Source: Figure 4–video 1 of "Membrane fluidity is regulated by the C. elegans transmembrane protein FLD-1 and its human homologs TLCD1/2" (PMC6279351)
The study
The authors look for genes that affect how animal cells cope with saturated fat. They study the worm gene fld-1 and its human homologs TLCD1 and TLCD2, using siRNA knockdown in human HEK293 cells, and measure membrane fluidity by fluorescence recovery after photobleaching (FRAP).

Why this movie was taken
It is an example FRAP recording of live HEK293 cells given non-target (NT) control siRNA. The caption mentions no added palmitic acid, so these are presumably basal conditions. Green is BODIPY 500/510 C1,C12, a fluorescent fatty acid that labels cell membranes. Single panel, confocal, 40X water objective, 37°C, 256 × 256 pixels. According to the methods, at least ten images are taken before a region is bleached with the 488 nm laser, and recovery is then followed for 25 s. The yellow circle is presumably the bleached region (not stated). No clock or scale bar is visible in the supplied frames; the frame interval is not stated.

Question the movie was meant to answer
How does fluorescence in the bleached region change over time after the bleach, and how fast?

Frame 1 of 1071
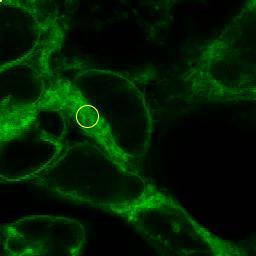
These HEK293 cells have taken up a BODIPY-tagged C12 fatty acid, which cells typically activate to acyl-CoA and build into phospholipids and other lipids, largely at the endoplasmic reticulum (ER). The label is densest in finely textured cytoplasm packed between large dark ovals. These ovals are most likely nuclei, which lack extensive internal membrane, and their thin bright rims would then be nuclear envelope, which is continuous with the ER. The marked circle lies in one of these membrane-rich strips beside a nucleus, so the test probably samples mainly ER and other internal membranes rather than plasma membrane alone.

Lipids in a fluid bilayer constantly exchange places sideways. Loosely packed, unsaturated acyl chains speed this movement, while straight, saturated chains pack tightly and slow it. The laser will destroy fluorophores locally without removing the lipids, so any recovery should come from intact probe moving in from connected membrane. Its speed reports fluidity, though membrane continuity and geometry also matter. The non-target siRNA should leave TLCD1 and TLCD2 expressed, providing the baseline.

At present the membrane in the circle is about as bright as the strip on either side, with no depleted patch. The probe therefore appears evenly distributed along it, consistent with the pre-bleach state.

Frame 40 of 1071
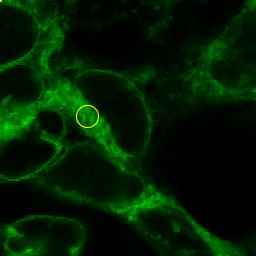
The membranes remain at steady state: no bleach has occurred, and the BODIPY-labelled lipid in the circle stays about as bright as the neighbouring strip. Labelled lipids are presumably diffusing throughout, but with intact probe on all sides, those leaving are replaced by equally bright ones, so their exchange is invisible. Only a local loss of fluorescence will expose it.

The fine texture of the strip, including small dark gaps in and beside the circle, shifts slightly while the overall shape and the nuclear outlines hold still. This probably reflects ER and other organelles jostling, or slight focus change and scan noise. Such motion could also carry probe, so later recovery need not be purely lateral diffusion.

The wider cell shows no clear dimming, so imaging alone is causing little bleaching so far. This gives a stable baseline against which a sudden drop in the circle could be attributed to the bleach pulse.

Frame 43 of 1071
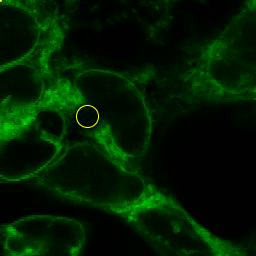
The bleach pulse has now knocked out the BODIPY fluorophores in the circle, confirming that it marks the target. Membrane that matched its surroundings three frames ago is nearly black, while nuclear outlines and neighbouring cells look unchanged. Intense light presumably destroyed the dye photochemically. The lipids and bilayer should still be there, so this is probably a hole in the label rather than in the membrane.

Loss extends a little beyond the circle into both cut ends of the strip, which fade toward it. Bleached and intact lipids may already have exchanged during the pulse and before this scan, although spread of the laser light could do the same.

The dark zone crosses the strip's full width, so in this plane intact probe must enter mainly from the two bright ends, with further supply possible from membrane above and below. A steep gradient in intact probe now exists, but this frame alone cannot show refilling.

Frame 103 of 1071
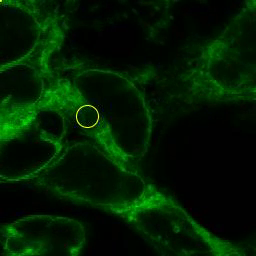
Intact BODIPY-labelled lipid is now moving into the bleached membrane, so recovery has begun. The circle rises gradually from nearly black to a dim signal, regaining about a fifth of what it lost, still well below the strip on either side. Both cut ends creep toward it and their edges soften. The membrane about two circle radii away dims by roughly 6–8% on both sides, while other cells stay constant, so each side is giving up probe. That is the pattern expected if bright and bleached lipids are trading places by lateral diffusion through connected membrane, probably ER. Reversible recovery of the dye itself would more likely brighten the circle evenly, without the ends advancing or the flanks dimming.

The half of the circle facing the larger membrane mass gains a little faster, so that larger reservoir probably supplies more. The nuclear outlines and strip keep their shape, so the cell is not sliding bright material into place, and the pulse evidently left a hole in the label, not in the membrane. If the remaining frames span 25 s, this is roughly the first 1.5 s, too early to judge a half-time or an immobile fraction.

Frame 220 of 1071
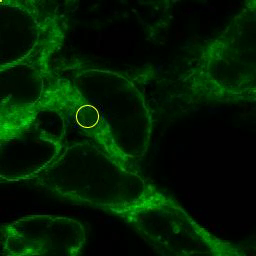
Intact BODIPY lipid keeps spreading into the bleached membrane, and the bleached zone is filling in. The circle brightens gradually, without a jump, and has regained about 36% of the lost signal, which leaves it a little under half its original brightness. The dark break across the strip has become a smooth, still deep dip joining its two ends. This fits labelled and bleached lipids mixing through continuous membrane, probably ER.

The gain is slightly smaller than before although the interval is about twice as long, so refilling has slowed to less than half its first average rate. Diffusion predicts this: as the gradient flattens, net flow falls, and later probe must come from farther along the strip.

That longer reach is visible. Membrane three to four circle radii away, nearly unchanged in the first step, has now lost several percent on both sides, while separate cells have faded by only about 1%. The depletion is therefore spreading outward from the bleach, as expected if these membranes supply the probe, and imaging bleach can explain little of it. If the remaining frames span 25 s, this is about 4 s after the bleach. The remaining deficit could still be slow exchange rather than immobile lipid.

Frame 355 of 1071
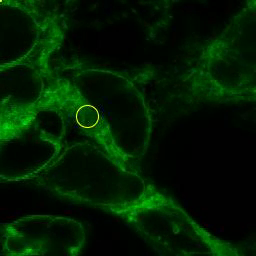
Intact BODIPY lipid is still entering the bleached membrane, more slowly than before. The circle gains about another 9% of the lost signal, clearly more than the flicker between scans, and has now regained about 45%. It stays clearly dimmer than the strip on either side. If the remaining frames span 25 s, this is about 7.5 s after the bleach; the steepest part of the rise is over, but the rise is not.

The dip softens from both sides. Membrane just outside the circle, which also lost label in the pulse, keeps recovering, while membrane farther along the strip and into the larger mass keeps fading by a percent or two. Separate cells hold nearly steady, so most of this fading is better read as donation of probe than as bleaching by the imaging laser.

The remaining deficit has at least three possible sources: a local pool partly destroyed by the pulse, slow exchange through winding ER, or lipid in poorly connected organelles. It therefore need not mean rigid membrane.

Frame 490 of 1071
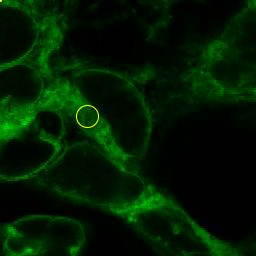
Intact BODIPY lipid continues to enter the bleached membrane, at about half the pace of the previous interval. The circle gains roughly 4% of the lost signal, small but several times the scan-to-scan uncertainty, and has regained nearly half. If the remaining frames span 25 s, this is about 11 s after the bleach, so most of the recovery so far came in the first few seconds, followed by a long tail.

The lasting contrast helps separate the explanations for the deficit. The adjoining strip stands at about 80% of its original brightness, because the pulse and the refilling have drained it, so the circle could not reach its old level quickly even if every lipid were free. Yet the circle is only at about 54%, so local depletion explains part of the deficit and not all. The rest is lipid that has not yet exchanged, perhaps delayed in winding ER or held in organelles poorly connected to it.

The strip and the nucleus beside it hold their shape, so cell movement does not explain the slowing.

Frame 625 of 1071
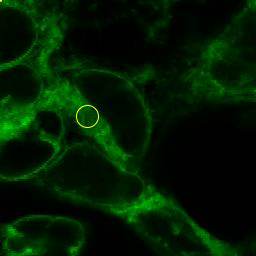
The bleached membrane is still slowly gaining intact BODIPY lipid. The circle regains roughly another 3% of the lost signal and passes the halfway mark, but it remains dimmer than the strip on both sides. If the remaining frames span 25 s, this is about 14 s after the bleach, so the slow phase has already lasted longer than the fast one.

The membrane that supplies the probe keeps losing a little over the same interval, so exchange between the circle and its surroundings continues rather than having stopped. A slow tail of this kind is expected when bright probe must arrive from ever farther along a narrow strip. It could also come from a second pool of lipid that exchanges slowly, such as membrane in organelles poorly joined to the ER; one curve cannot separate the two.

The two phases carry different information: the early rise mainly reflects how fast connected lipids move, and so bears on fluidity, while the late level depends more on how much membrane is accessible and how much label is left nearby.

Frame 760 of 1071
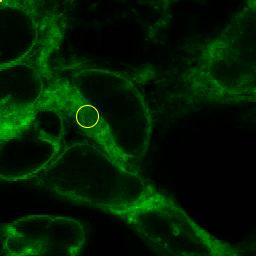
The bleached membrane continues its slow recovery: intact BODIPY lipid adds roughly 2% of the lost signal over this interval, a gain too small to see between two single scans but clear when scans are averaged. The circle has now regained about 54–55%. If the remaining frames span 25 s, this is about 17 s after the bleach.

The recovered signal, compared with the original brightness at each point, is lowest near the middle of the bleached stretch and rises smoothly toward both ends of the strip. Label has therefore reached the whole width, but a shallow gradient survives, and a gradient is what keeps drawing intact probe inward. This shape fits slow diffusion along a narrow strip fed from its two ends. If poorly connected organelles also hold bleached lipid, they must be mixed among accessible ER on a scale this image does not resolve.

Separate cells have kept nearly all of their brightness, so bleaching by the imaging laser can hide only a small part of the late rise.

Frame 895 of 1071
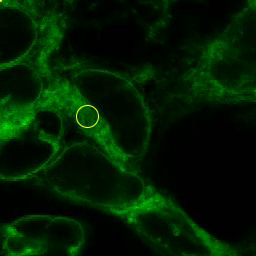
The bleached membrane gains very little more intact BODIPY lipid, about 1–2% of the lost signal, and the circle stays dimmer than the strip on both sides. If the remaining frames span 25 s, this is about 21 s after the bleach, and the curve is close to level. The circle matched its neighbours before the pulse and the strip has kept its shape, so the lasting dip is bleached label rather than a naturally membrane-poor spot.

The circle is now at about 60% of its original brightness and the adjoining strip at just over 80%, and both are barely changing. Close surroundings and circle are therefore not simply evening out at the pace seen early on. The deficit probably combines three parts: label lost from the nearby pool, a slow diffusive tail, and lipid that is poorly connected to the rest.

Rims of the nucleus and vacuole-like compartment on the far side of the strip from the bleached cell's nucleus have been shifting slowly, while the tested strip itself stays in place. No membrane blebs or swells, so the pulse caused no visible gross damage that would explain the slowing.

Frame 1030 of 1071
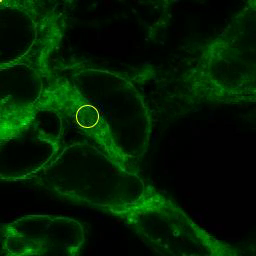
The bleached membrane has essentially levelled off. Any gain of intact BODIPY lipid in this interval is below 1% of the lost signal, barely above the noise of averaged scans, and the circle stays dimmer than the strip on both sides. If the remaining frames span 25 s, this is about 24 s after the bleach, so recovery is incomplete within the test window, at about 57% of the lost signal.

The fine texture of the strip beyond the circle, including a small dark gap with a brighter surround, keeps the arrangement it has had since before the bleach. Organelles there have hardly mixed while the label was refilling, so jostling probably contributed little, and lateral lipid diffusion is the better explanation. This agrees with COS7 cells, where modelled rearrangement of the ER network has little effect on the spread of membrane proteins (PMC10432226).

In this control cell, exchange is fast for a few seconds, then tails off over most of the recording. The early rate is the useful baseline for fluidity, but one cell cannot show what TLCD1 or TLCD2 does; that needs curves from many control and knockdown cells.

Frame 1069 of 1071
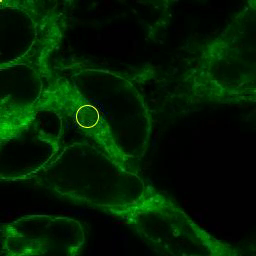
The bleached membrane did not visibly change in this last interval, roughly one second if the remaining frames span 25 s. Any net gain of intact BODIPY lipid is within scan-to-scan flicker, and the circle ends dimmer than the strip on both sides, at about 61% of its original brightness against about 81% just outside. Mobile lipids are presumably still trading places, but with too little net flow of intact probe in one second to show.

The nuclear outlines and the texture of the strip hold still, so nothing suggests a change in focus or a late movement of organelles into the circle.

The recovery rate here is best read as an effective lipid mobility, shaped by fluidity together with membrane connections. The final level is not a simple immobile fraction, because the strip that feeds the circle has itself been partly drained of intact label.

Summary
These HEK293 cells have taken up BODIPY-tagged C12 fatty acid and probably built it into lipids, mainly of the ER and other internal membranes. Until at least frame 40, the tested strip beside a nucleus stays evenly labelled. By frame 43, the laser has destroyed about nine tenths of the label across its width, presumably leaving the bilayer in place. Intact labelled lipid then enters from the strip's two ends, slightly faster at first from the side of the larger membrane mass. The circle regains about 19% of the lost signal by frame 103, 36% by frame 220, 45% by frame 355, 52% by frame 625 and 57% by the end. If the post-bleach frames span 25 s, these points are about 1.5, 4, 7.5, 14 and 25 s after the bleach. Recovery is fast, then slow, and levels off only after about frame 900. Membrane near the bleach dims first and membrane farther away later, while separate cells keep nearly all their brightness, so lateral diffusion through connected membrane best explains the refilling. The tested strip keeps its shape and texture.

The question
The movie answers this for one cell. The circle falls from full brightness to about 10% at the bleach (frame 43), rises quickly (frames 103 and 220), then slowly, to about 61% of its original brightness (frame 1069). About 57% of the lost signal returns. Half of that final recovery is reached near frame 155–160, or about 3 s if the post-bleach frames span 25 s; half of the whole loss is reached only after roughly 11–12 s. The time scale is inferred, because the frame interval is unstated, and the display may not be linear in dye. Imaging bleach appears small. Measured the same way, the paper's single control cell given palmitic acid takes about 6 s to reach half its recovery and regains about 39%, which fits slower lipid movement but is only one cell. This movie cannot separate fluidity from membrane connectivity, or show any effect of TLCD1 or TLCD2.

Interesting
1. The bleached membrane ends at about 61% of its original brightness, the strip just outside at about 81%, and membrane three to four circle radii away at about 86%. Part of the deficit is therefore local loss of label, not immobile lipid. The rest may exchange slowly or sit in organelles poorly joined to the ER. The gradient is clear, its cause uncertain. A longer recording, a second bleach of the same spot and ER and organelle markers would help: a trapped pool, already bleached, should let the second recovery be more complete.

2. Probe is concentrated in perinuclear membrane, with no obvious separate bright outline at most cell borders. The assay may therefore report ER more than plasma membrane. I am moderately sure, since thin rims could include either membrane. Nuclear, ER and plasma membrane markers, with FRAP at each site, would test it.

3. Rims of neighbouring compartments on the side of the strip away from the bleached cell's nucleus shift by about a quarter of the circle's radius over the recording, mostly gradually after frame 103. The outer rim of that nucleus shifts less, and a separate cell elsewhere also moves slightly. Since the directions differ, this is probably local cell or nuclear movement rather than stage drift, though uneven focus change remains possible. Fast z-stacks with a nuclear marker would separate them.

